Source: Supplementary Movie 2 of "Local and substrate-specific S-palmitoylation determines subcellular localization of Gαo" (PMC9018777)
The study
The authors ask how the G protein subunit Gαo, which is attached to membranes by two fatty acids (N-myristoyl and S-palmitoyl), comes to be at particular membranes of the cell. They use GFP fused to its first seven residues (Nt7) and to variants of this short sequence, expressed in cultured cells.

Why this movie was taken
Palmitate can be removed again by thioesterases, and the authors test whether this matters for where the constructs are found. Live mouse neuroblastoma Neuro-2a (N2a) cells express MGNC-Nt7-GFP, a variant with the palmitoylatable cysteine moved from position 3 to 4, and MannII-mRFP, a Golgi marker. Palmostatin B (50 µM), which blocks depalmitoylation, was added and recording began immediately; cycloheximide was present to stop new protein synthesis. Spinning disk confocal, one image per 30 s for 45 min. Two greyscale panels show the same field: left, apparently the GFP construct; right, apparently the Golgi marker (panels are not labelled). No clock or scale bar is printed. A companion movie shows the unmodified Nt7-GFP.

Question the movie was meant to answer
Does the distribution of the GFP construct within the cells change after Palmostatin B is added, and if so, where and when?

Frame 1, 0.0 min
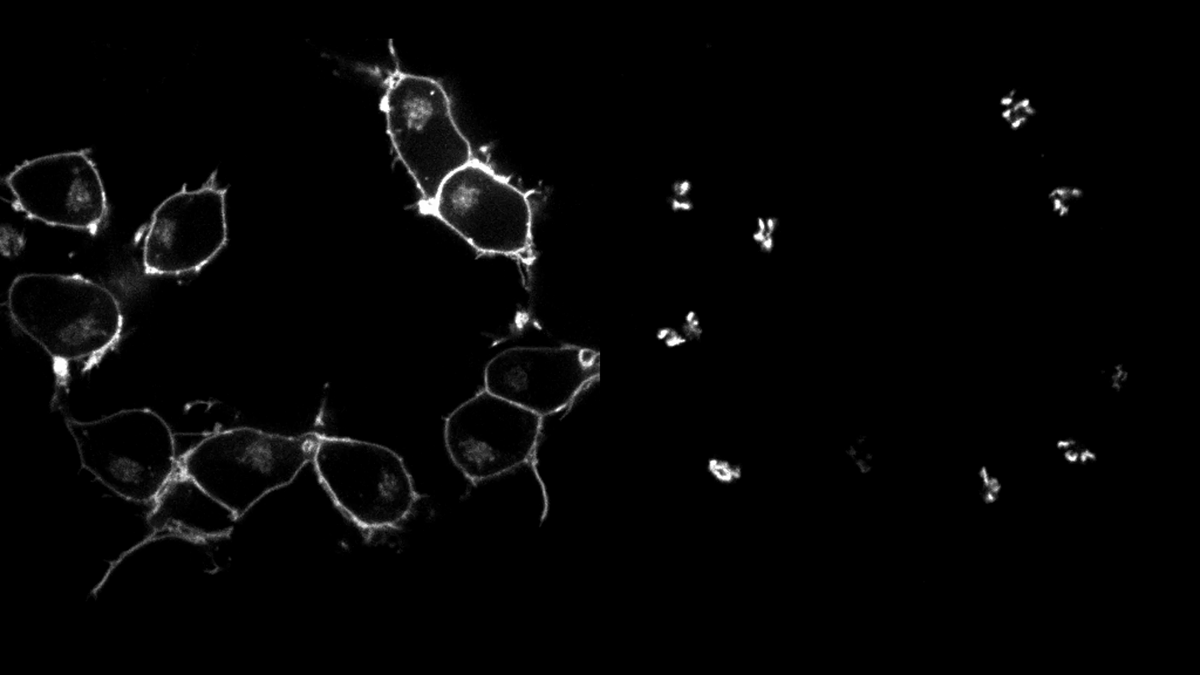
Gαo's first residues act as a lipid anchor, and in these N2a cells that anchor carries GFP. From other work, myristate is added during synthesis and holds a protein to membranes only weakly. Palmitate, added by DHHC enzymes, many of them at the Golgi, makes the hold much firmer and lets the protein travel on vesicles to the plasma membrane. Thioesterases such as APTs and ABHD17s remove palmitate, so the protein can come loose, diffuse and be recaptured at the Golgi.

Palmostatin B now blocks that removal, while cycloheximide stops new construct from feeding the Golgi. If the Golgi pool depends on returning, depalmitoylated molecules, it should fade as its contents move outward; palmitate-bearing construct might also spread to other membranes.

At the start, the plasma membrane holds most of the visible MGNC-Nt7-GFP, tracing cell bodies, contacts and thin processes. A dimmer pool sits in one patch inside most cells, at positions matching the MannII-mRFP clusters. The patch looks more diffuse than the marker, so it may include trans-Golgi or endosomal membranes. The cytosol is dark, so little construct appears to be free. The MannII-positive Golgi is compact, giving a reference for later changes. With recording just begun, this is effectively the untreated distribution.

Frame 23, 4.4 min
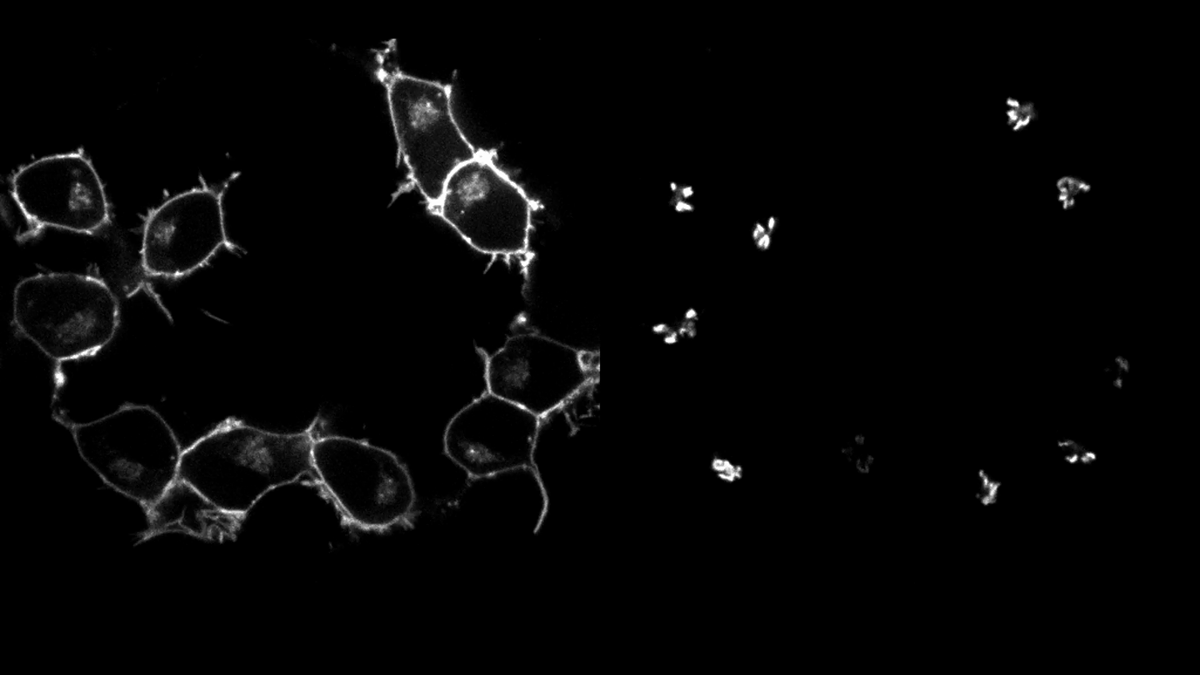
Over the first four minutes, the N2a cells keep MGNC-Nt7-GFP essentially where it was. The plasma membrane still holds most of it, the cytosol stays dark, and the dimmer internal patch persists beside the compact MannII-mRFP Golgi. Small differences in patch brightness between cells, and a few bright dots, are no larger than the frame-to-frame variation. This delay is plausible: Palmostatin B must enter and inactivate the thioesterases, and even then the Golgi pool would drain only as fast as vesicles carry it outward. It does not yet show whether the pool depends on depalmitoylation.

What does change is cell shape. Filopodia-like protrusions extend, bend and withdraw within a minute or so, and a long process from the lower cell cluster shortens until ruffled membrane remains near the cell bodies, although part may have left the focal plane. This is probably ordinary actin-driven motility. The construct marks the protrusions because it is anchored in their membrane, so local brightening there, where membrane folds, need not mean recruitment.

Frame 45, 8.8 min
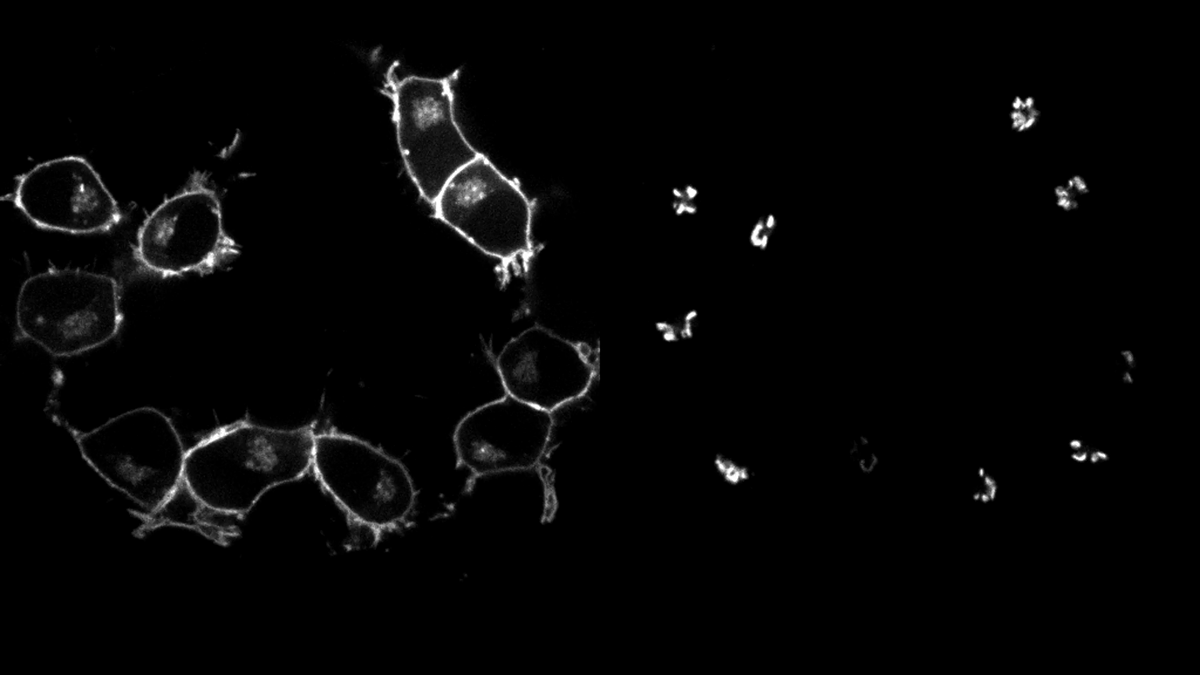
Nearly nine minutes into Palmostatin B, the N2a cells are building up MGNC-Nt7-GFP in the Golgi region instead of draining it. The patch is on average about a quarter brighter than at the start, and it has gained in every cell, though hardly in the upper cell of the upper pair. The gain is largest in the two upper-left cells and the upper right-hand cell, at 1.3- to 1.6-fold. Bright puncta also stand out within or beside several patches. MannII-mRFP still marks compact, slowly rearranging Golgi elements that stay in focus and show no matching general rise, so a focal shift does not easily explain the change.

This counts against the early-fading prediction. Palmitate-bearing construct that is no longer released may be staying on Golgi or nearby endosomal membranes, although late maturation of already-made GFP could add some signal.

The plasma membrane remains the dominant pool and the cytosol is still dark, so there is no wholesale release. Protrusions keep remodelling: one upper-left cell develops a ruffled margin, and the strand below the upper pair breaks into beads and fades from the focal plane.

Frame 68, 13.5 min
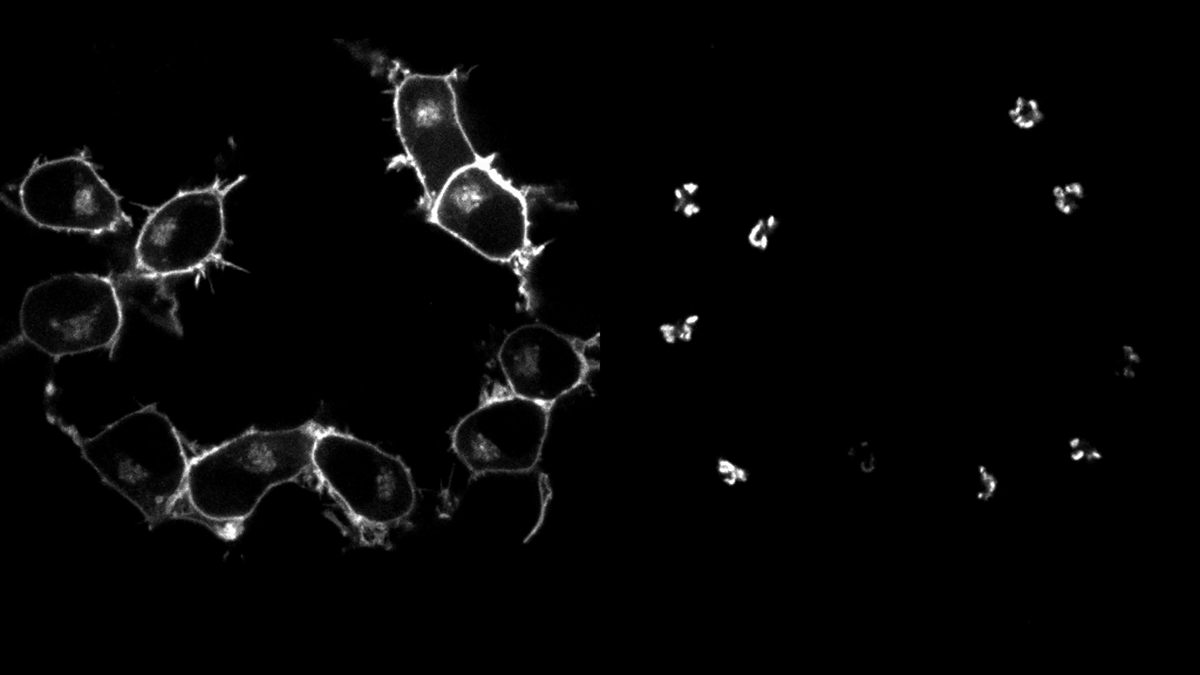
The N2a cells keep adding MGNC-Nt7-GFP to the Golgi region through 13.5 minutes in Palmostatin B, slowly and in every cell. The patch now averages about 1.4 times its starting brightness, including in the lower cells, where the gain is hard to see from one moment to the next because the patches are dim. The MannII-mRFP elements beneath remain compact. The puncta noted earlier come and go, and the sharp dots in the upper-left cell have blurred into its patch. They are therefore better read as moving carriers or endosomes crossing the focal plane than as growing deposits; what builds up is the patch as a whole.

A slow, shared rise would fit a construct that continues to reach the Golgi by membrane traffic but is no longer released from it by depalmitoylation. The movie does not show where the added signal comes from.

Surface remodelling is livelier. The upper pair pushes a ruffled protrusion toward the right-hand cells, where membrane folds also gather at the contact, and the middle lower cell's underside becomes more concave. The construct goes with these membranes, so their brightness probably reflects folding.

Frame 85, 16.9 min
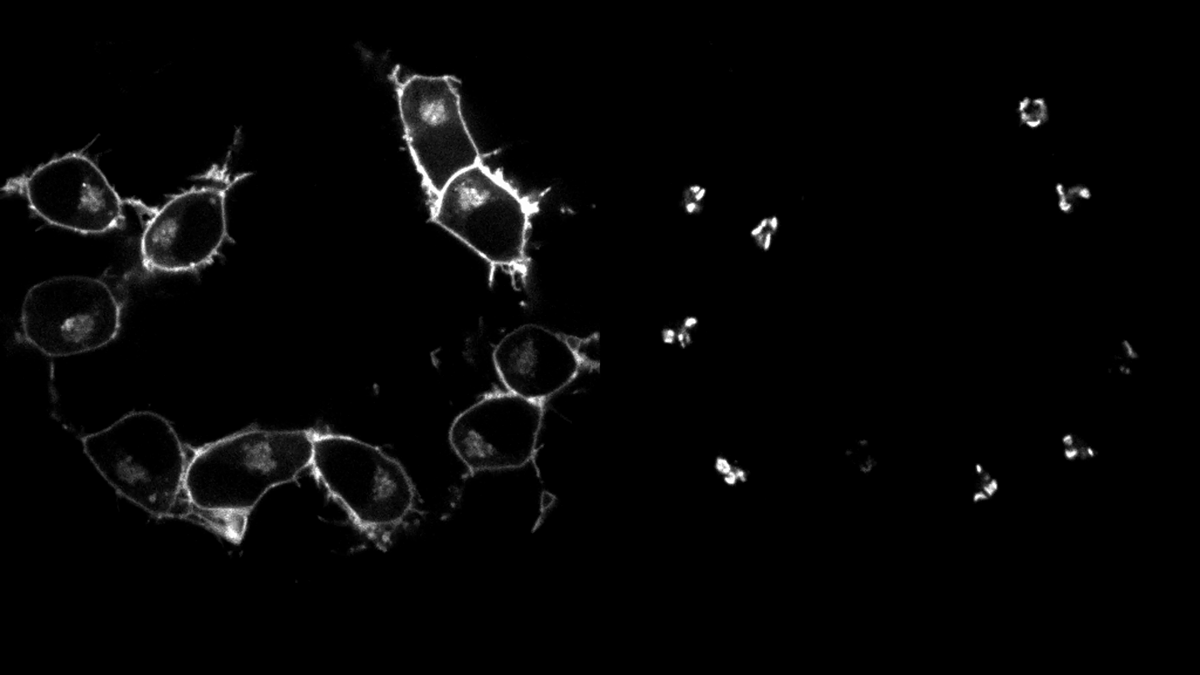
After almost 17 minutes in Palmostatin B, every N2a cell holds more MGNC-Nt7-GFP in the Golgi region than at the start, on average about 1.5 times as much signal. In the lower of the three left-hand cells a bright spot appears in the patch, making it look compact, while the cell outline has dimmed to about two thirds of its initial brightness. There, the balance shifts from surface to Golgi region. The MannII-mRFP elements regroup within the same patches without brightening to match, so the gain is not simply better focus or Golgi compaction.

A second change begins: a faint haze now surrounds the patch in the two upper-left cells and some others, while the nucleus stays dark. Freely diffusing GFP should enter the nucleus, so the haze is more likely construct on fine internal membranes than released protein.

The protrusion reaching from the upper pair toward the right-hand cells has largely left the plane, leaving short spikes at that margin. The long process below the right-hand cells becomes a small loop, and the membrane web beneath the middle lower cell broadens. Isolated membrane pieces beside the right-hand cells are probably thin protrusions entering focus, rather than released construct.

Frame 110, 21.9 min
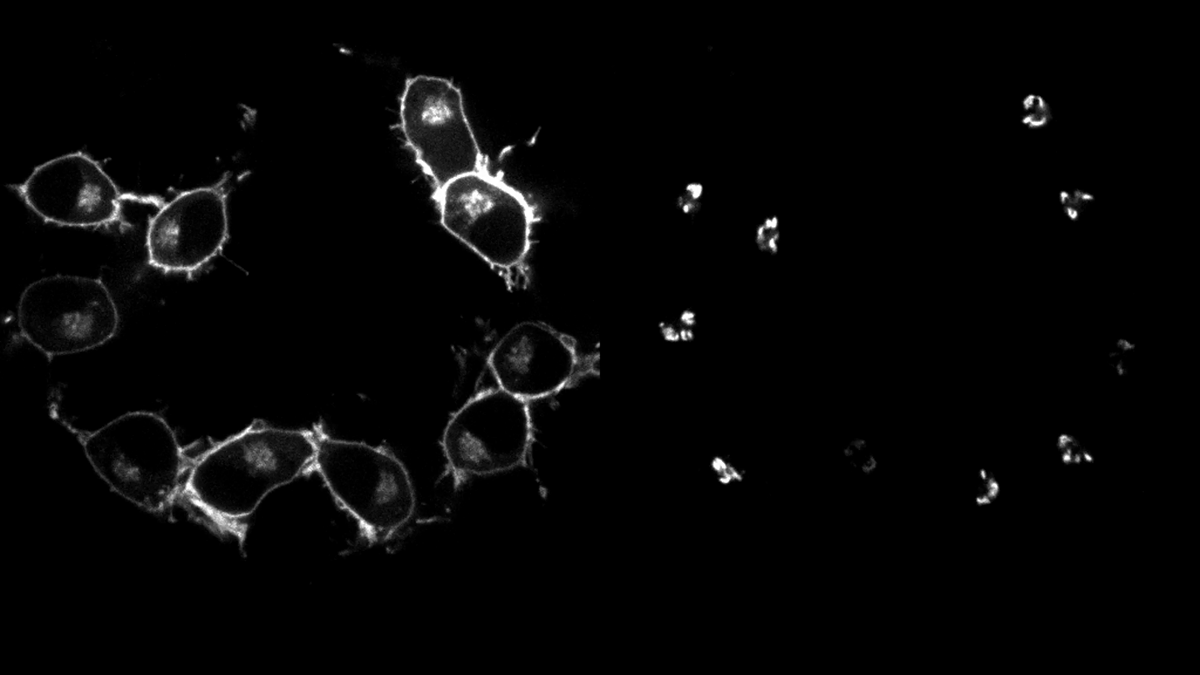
Almost 22 minutes into Palmostatin B, MGNC-Nt7-GFP continues to accumulate in the Golgi region, which averages about 1.6 times its starting brightness. The lower cell of the upper pair has the brightest patch, granular around the MannII-mRFP elements, but the upper-left cells have gained more in proportion, to nearly twice their start. In the lower of the three left-hand cells the compact bright spot has loosened. That spot was transient, probably a local cluster of Golgi or endosomal membrane, yet the patch stays about a third brighter than at the start and the cell outline keeps dimming.

Without new synthesis, the added Golgi signal has to come from construct already made. Traffic from the plasma membrane could carry palmitate-bearing molecules inward, and late GFP maturation could add signal; this movie cannot separate them. Haze around the patches is a little stronger, with dark nuclei still giving no sign of a large free pool.

Meanwhile the membrane bridge between the two upper-left cells thickens, one of them extends a fine filopodium, and the loop below the right-hand cells is no longer visible, all probably ordinary motility.

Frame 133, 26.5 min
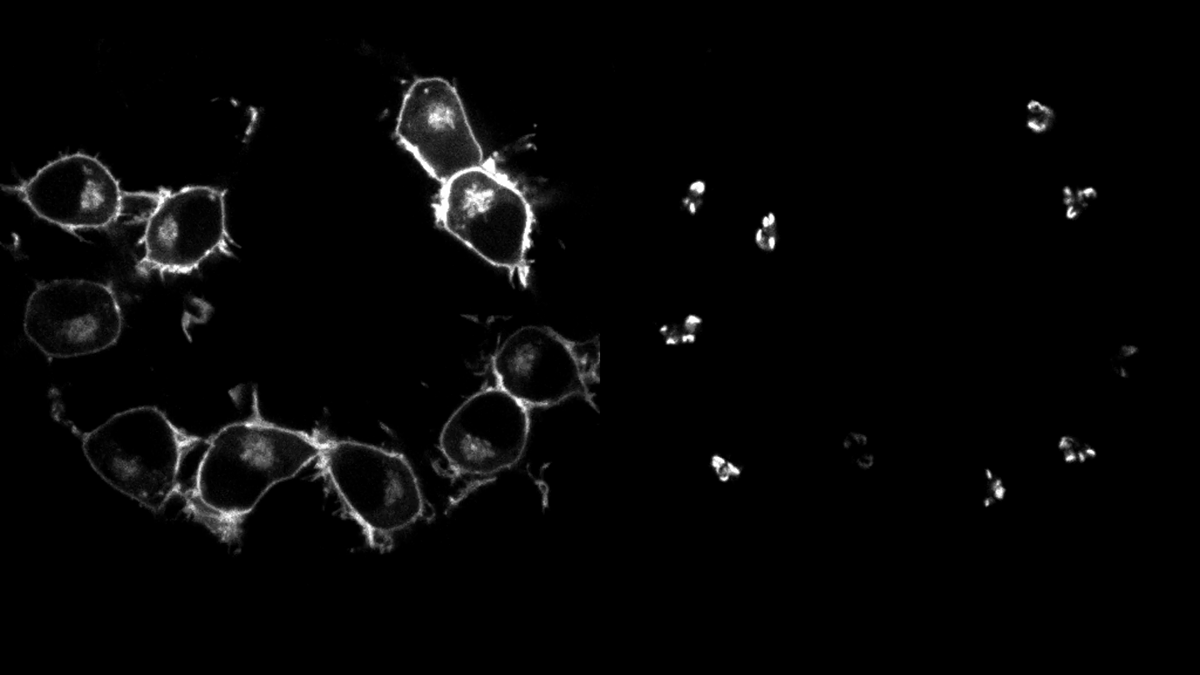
The N2a cells keep raising MGNC-Nt7-GFP in the Golgi region, now to about 1.7 times the starting level on average after 26.5 minutes in Palmostatin B. The lower cell of the upper pair has the most conspicuous patch, bright and granular over the MannII-mRFP elements. The left-hand cell of the upper-left pair has gained relatively more, to about twice its start, and the lower cells have gained about half as much again as they began with. This is therefore a response shared across the field, differing in size between cells.

The haze around the patches has also become clear in most cells, filling the cytoplasm beside the nucleus but not the nucleus itself. A freely diffusing GFP fusion this small should enter the nucleus, so the haze is more likely fine membranes, such as endoplasmic reticulum or small vesicles. In the lower cell of the upper pair, a thin streak that appears inward of the plasma membrane and then breaks up could be a tubular carrier or a membrane fold.

Elsewhere, the middle lower cell raises a spike with a thin sheet beside it, and membrane folds between it and its left neighbour retract, opening a gap. These are probably actin-driven.

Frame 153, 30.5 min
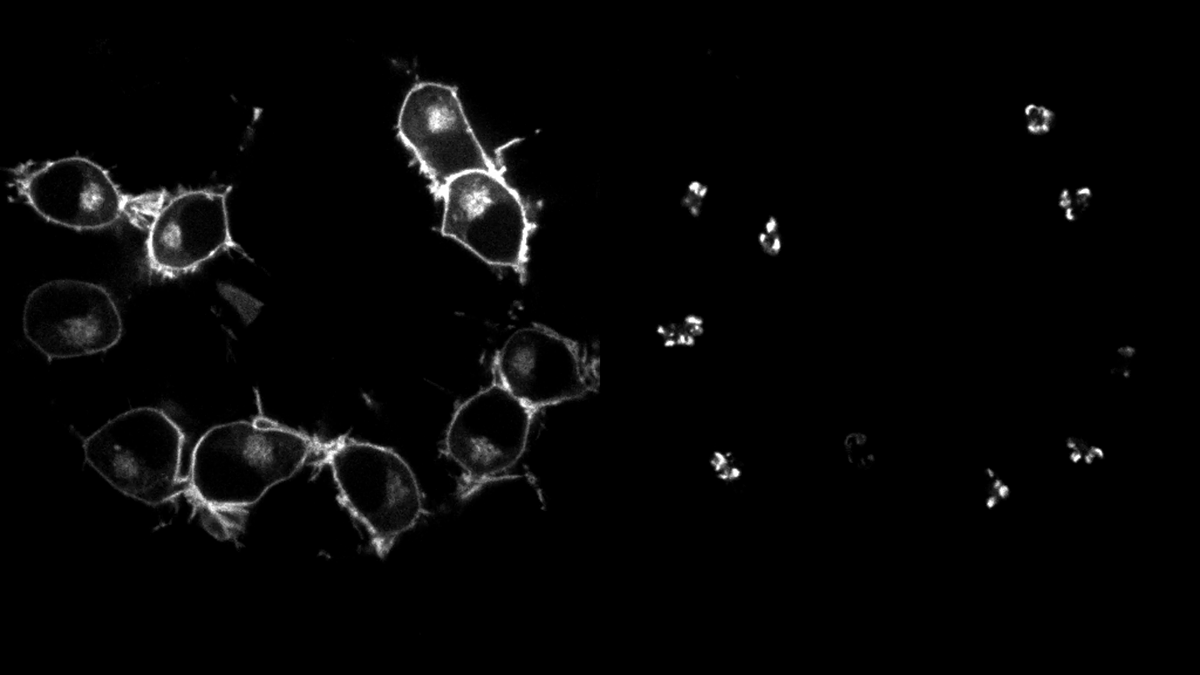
The right-hand cell of the upper-left pair makes the clearest gain of MGNC-Nt7-GFP in the Golgi region between 26.5 and 30.5 minutes in Palmostatin B. Its patch rises by about a fifth, to some 2.4 times its start, and becomes more compact as its MannII-mRFP elements draw together slightly. Compaction contributes, but the patch's total signal also rises, so construct has probably been added. The other cells hold the gains they have made, with little further change in the lower cells. With synthesis blocked, a real gain would have to come from existing construct, probably by membrane traffic from the surface, but this is a guess. No pool drains, and the haze outside the dark nuclei is still present.

The surface stays active. Folds gather between the two upper-left cells, and an isolated curl below them thins to a strand before a flat sheet appears beside it, as expected of a ruffle crossing the focal plane. The middle lower cell rounds out its concave underside and narrows the gap to its left neighbour. A small membrane loop forms at its spike's base, possibly a closing fold or macropinocytic cup.

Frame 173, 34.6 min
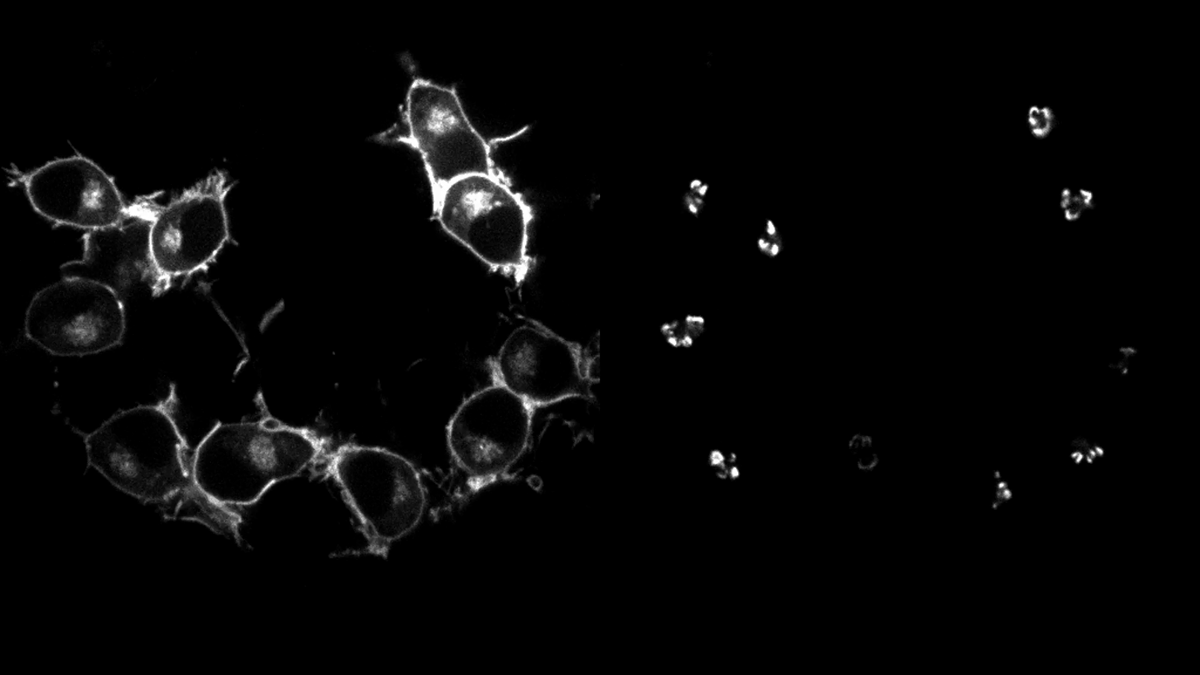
MGNC-Nt7-GFP goes on accumulating in the Golgi region of the N2a cells, to about 1.9 times the starting level on average after 34.6 minutes in Palmostatin B. The right-hand cell of the upper-left pair keeps its compact patch, so its gain was not a momentary fluctuation. The middle lower cell's patch is about twice its starting brightness at the Golgi's position, though its MannII-mRFP signal is faint, so its Golgi may lie partly outside the focal plane. The haze in the cytoplasm has strengthened too, notably in the lower right-hand cell, while nuclei stay dark.

The plasma membrane shows no common loss: it dims in the lower left-hand cell but holds or brightens in several others. Inward traffic from the surface is therefore possible but not demonstrated.

The largest change at the surface begins at about 32 minutes, when membrane strands and folds spread above the middle lower cell and nearly bridge to the sheet below the upper-left pair; by 34 minutes they have broken into separate pieces, probably by retracting or leaving focus. A dim, membrane-bounded flap then appears beneath that pair, probably a broad protrusion entering focus. The small loop at the spike's base stays put, making a closing macropinocytic cup less likely than a persistent fold.

